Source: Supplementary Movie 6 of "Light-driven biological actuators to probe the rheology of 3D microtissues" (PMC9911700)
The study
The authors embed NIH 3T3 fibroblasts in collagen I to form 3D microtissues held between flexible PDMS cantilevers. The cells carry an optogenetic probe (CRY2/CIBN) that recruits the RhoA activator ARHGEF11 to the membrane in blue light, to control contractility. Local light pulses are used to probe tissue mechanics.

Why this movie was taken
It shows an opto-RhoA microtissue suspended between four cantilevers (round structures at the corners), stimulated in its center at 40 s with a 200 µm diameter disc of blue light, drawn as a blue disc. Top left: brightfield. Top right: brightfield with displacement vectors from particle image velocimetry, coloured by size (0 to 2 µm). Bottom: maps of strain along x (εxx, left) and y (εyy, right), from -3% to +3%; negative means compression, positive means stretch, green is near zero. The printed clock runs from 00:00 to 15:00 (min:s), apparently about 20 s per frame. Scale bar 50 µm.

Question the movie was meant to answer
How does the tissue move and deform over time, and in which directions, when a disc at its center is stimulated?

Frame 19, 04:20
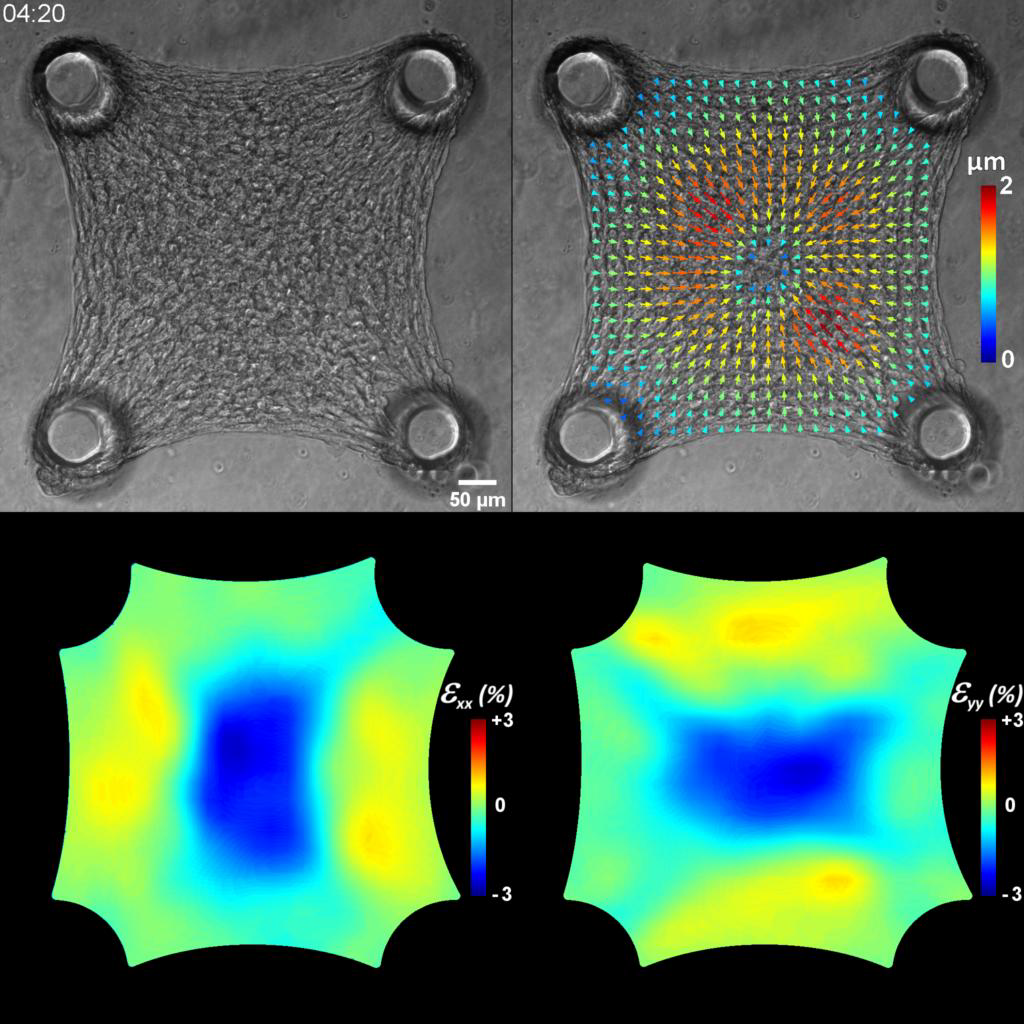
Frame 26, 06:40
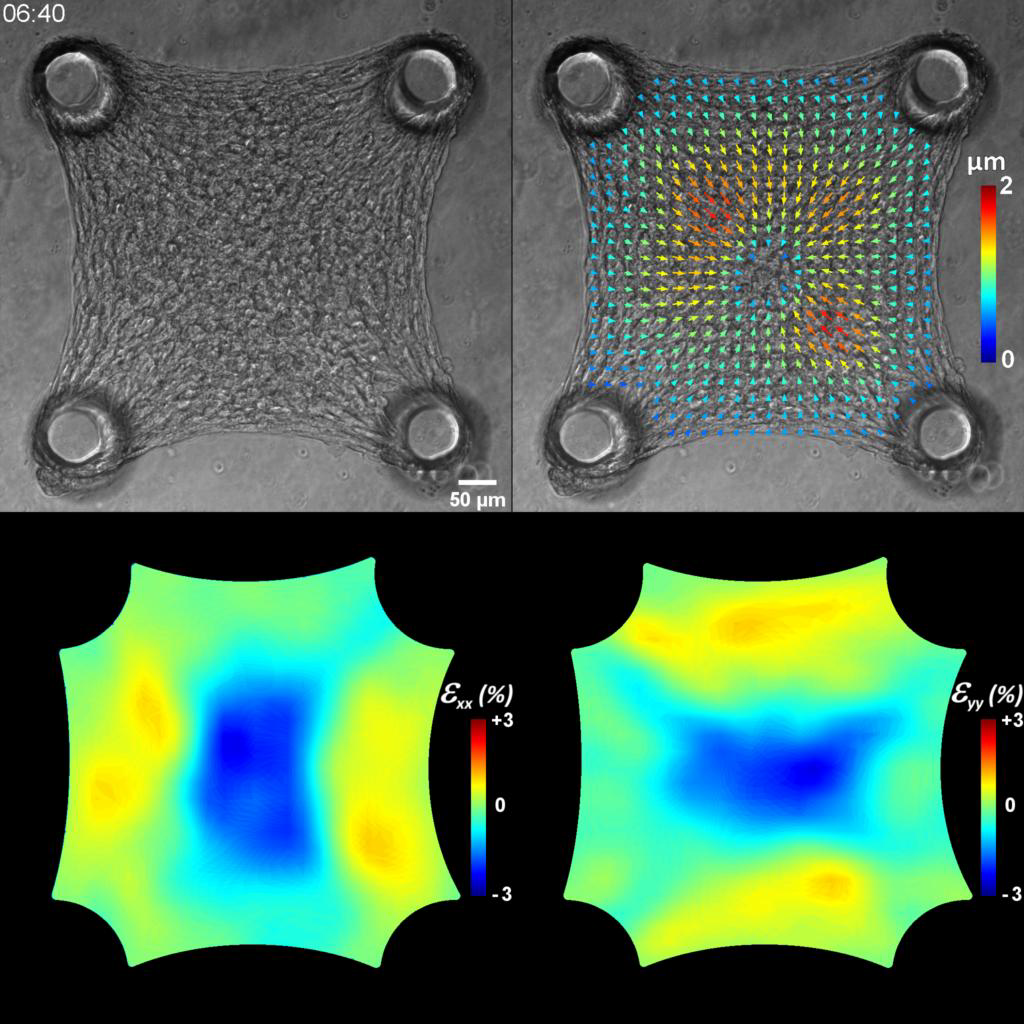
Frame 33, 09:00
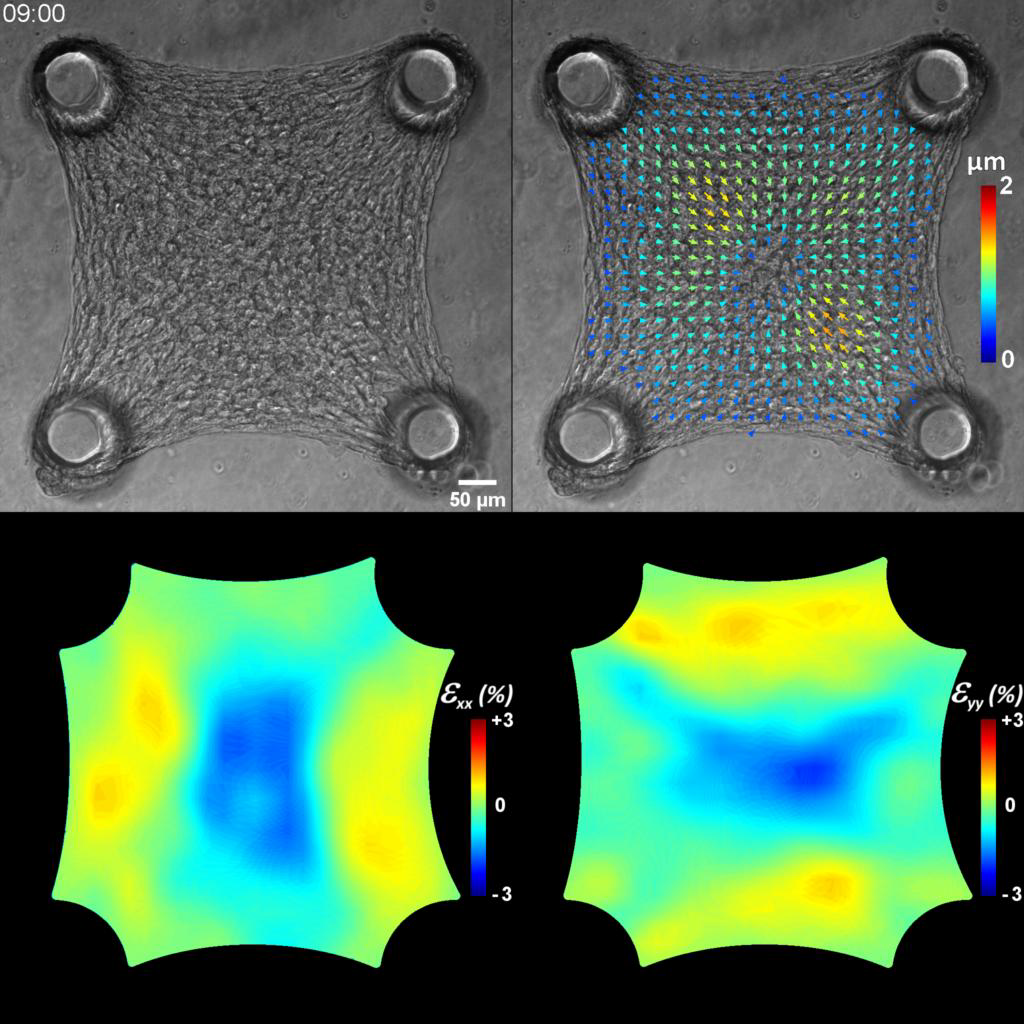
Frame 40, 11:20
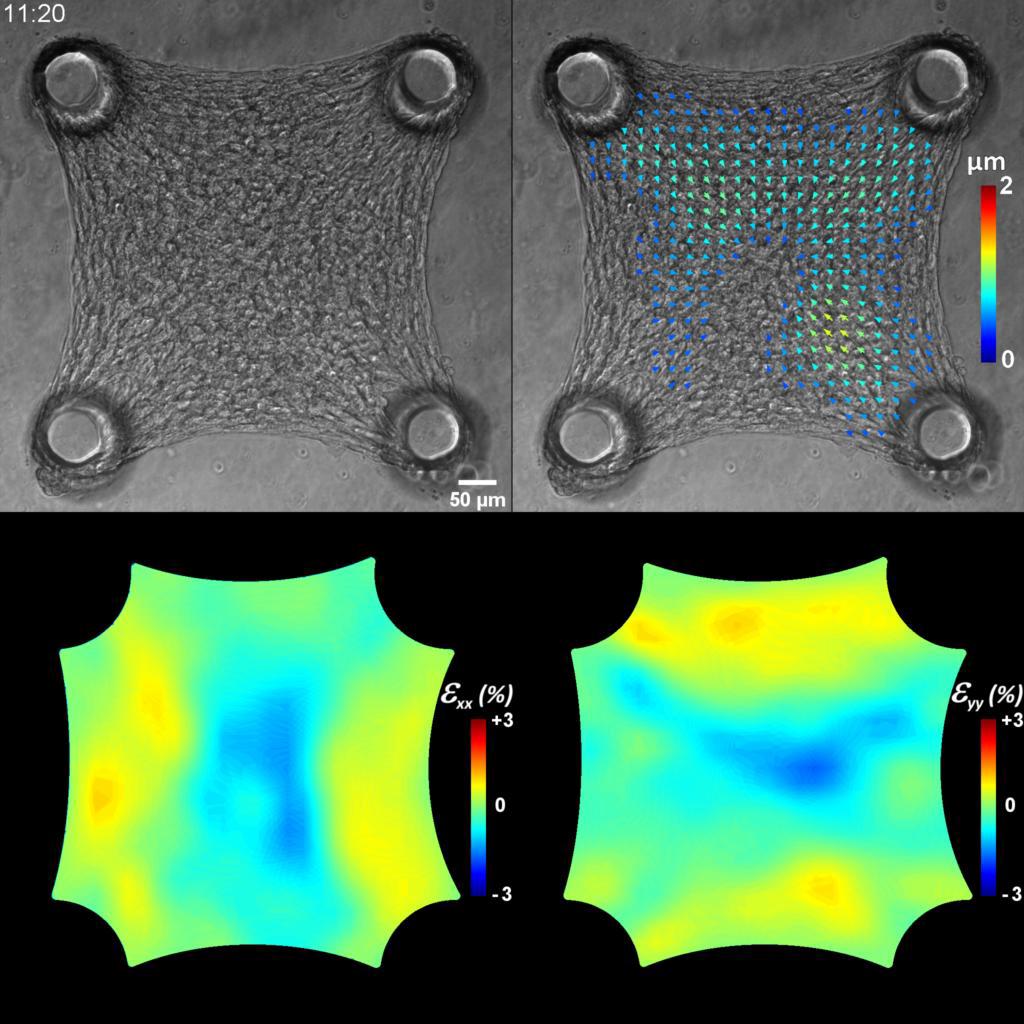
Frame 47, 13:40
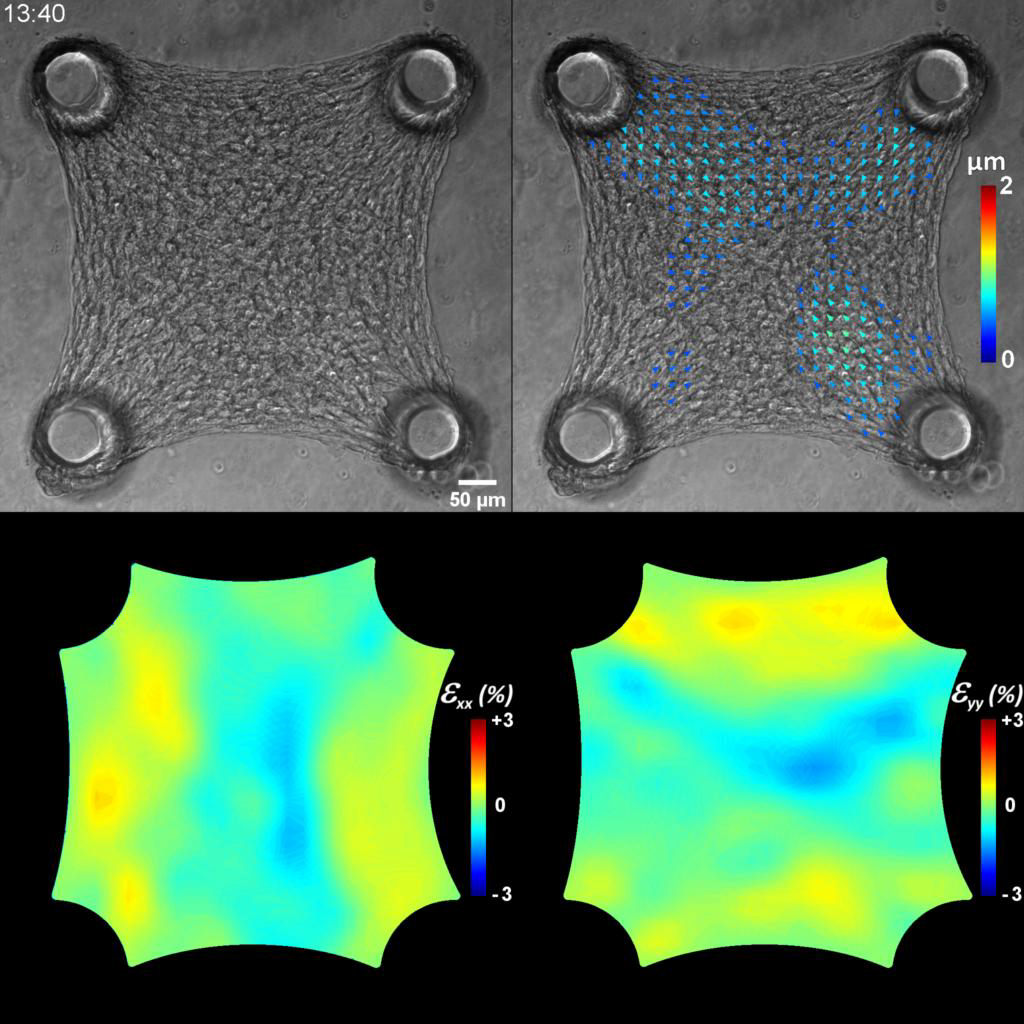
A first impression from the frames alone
Edges recoil before the core, so unlit tissue stays stretched after the pull fades. Frames: the free edges reach their furthest inward position around 02:20-03:00 and return toward rest ahead of the core, whose compression peaks around 04:20-05:00. The outer stretch keeps rising until roughly 06:20-08:00 and is still clear at 15:00, when most of the core compression is gone and the posts are back at their resting spacing. A single elastic sheet with a fading central pull should lose compression, stretch and edge displacement in proportion. The early edge return geometrically requires stretch to persist beside a core that is still shortened, so the edge timing is probably the primary anomaly. Inference: creep of cells and collagen, retightening of the edge strands (a tensional-homeostasis-like response to being slackened), or slow drift. The outer boundary is reset while the internal strain map is not.

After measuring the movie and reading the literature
Unlit tissue relaxes later than the pull
After a flash makes the middle of a small tissue contract, the posts and free edges peak first, the lit core next and the stretched unlit surround minutes later, which is the delayed (viscoelastic) stretch the authors already describe in a simpler tissue.

What cannot be tested comes first: no movie images myosin, blocks contractility, cuts an edge strand or follows an unlit square tissue. Cause is therefore inferred; timing is measured.

A flash on the middle of one four-post fibroblast tissue makes the lit core contract. Posts and free edges are drawn in and the unlit surround is stretched. The first reader noticed that these do not fade together, and the pixels agree. On raw brightfield, post closing peaks at 2.3 min, edge closing at 3.0 min and core shortening at 4.0-4.3 min. In the decoded maps, 4 of 4 unlit bands peak later, at 7.7-9.0 min, and moving the boxes does not change this. At 15:00 the posts are back, the core keeps 30-38% and the bands 50-81%. Strain drift of about 0.3% in Movie 7 means that only the left and top residuals are secure. The x edges end 0.56 µm beyond their starting separation.

The reader is right that a single elastic sheet fails. But edge timing is not a separate anomaly: edge closing is core shortening minus band lengthening. If unlit tissue creeps under the tension that the posts report, it must lag them, and the core peaks in between. A viscoelastic law driven only by the posts and fitted before the bands peak predicts all four bands at 15:00 within 0.03% strain; elastic, Maxwell and hold-last-value predictions do worse. Edge retightening is thus not required, though not excluded. Against a simple passive account, the fitted times run from 6 to 25 min, exceed the paper's two minutes, and fall to 1.5 min for Movie 7, where one of two bands fits poorly.

Stretch peaks after compression in 6 of 6 further pulses across Movies 2, 4, 5 and 7. Posts lead the core in 4 of 5, with one tie. Persistence is patchier: at least one band in 5 of 6 pulses, only one side in Movies 2 and 5, neither band in Movie 7. Edge overshoot did not recur in Movie 7, the only other test.

The source paper reports the phenomenon in two-post tissue: stress, then compression 70 s later, then stretch 200 s later, with loops. It relates the delay to the actomyosin cytoskeleton and to contraction amplitude, and argues against plasticity. For squares it shows only fields, amplitudes and fibre architecture.

What is left is small: the timing in one square tissue, and a hint that stretch across edge strands recovers more slowly than along them, from one tissue and two pulses. The authors' 15 square tissues and a long unlit baseline would settle it.

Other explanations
1. Slow drift or compaction added to creep (about 50% that it contributes to the 15:00 residual; about 10% as main cause). For: -0.3% strain away from the disc in Movie 7; further change between movies (A51->B1 core eyy -1.0%, registration r only 0.81); one-sided persistence in Movies 2 and 5. Against: bands begin at the flash and decline after 8-9 min. Only 40 s of baseline.
2. Active retightening of edge strands / tensional homeostasis (about 8%). For: left edge overshoot. Against: not needed by the held-out prediction; no overshoot in Movie 7; posts return to rest and do not exceed it. Not directly tested.
3. Plastic deformation (about 5%). For: 50-81% of band stretch remains. Against: bands still falling at 15:00; Movie 7 bands recover; Supp. Fig. 5 shows unchanged modulus and delay over six pulses, n=30, although in two-post tissue and without plotting residual strain.
4. PIV, drift or display artefact (about 2%). Independent flow on raw frames gives the same order.

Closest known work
Nearest: PMC9911700 (source, opened): same order and hysteresis in two-post tissue. Left over: the timing in one four-post tissue, the free-edge trace, and a one-tissue edge overshoot.
PMC7500532 (passages opened): step-stretched microtissues relax and recover with stretched-exponential kinetics, recovery slower. Differs: external stretch, mostly whole-tissue tension.
PMC7203149 (passages opened): reversible softening and lengthening, read as tensional homeostasis. Differs: oscillatory external loading, recovery in 160 s.
PMC5477492 (abstract opening only, not opened): RhoA optogenetics in single cells, flow reversal after activation stops.

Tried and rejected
- Frozen frames 3-8: handled with the clock.
- Whole-field drift: 0.1-0.4 µm, cancels in closing measures. Magnification or focus change: post separation returns to baseline.
- Elastic, Maxwell and hold-last-value band laws: all predict held-out time points worse than SLS-type.
- First Movie 4/5 band regions were chosen by their own mid-response stretch, which could bias peak time and persistence. Repeated with fixed boxes: the order survives, but persistence in Movie 5 proves one-sided, so that claim was narrowed.
- Movie 6/7 splice to see whether residual strain later vanished: order, gap and registration (r about 0.8) inadequate; inconclusive.
- Movie 5 post tracking resets between pulses; each pulse re-zeroed. Posts not tracked in Movie 2.

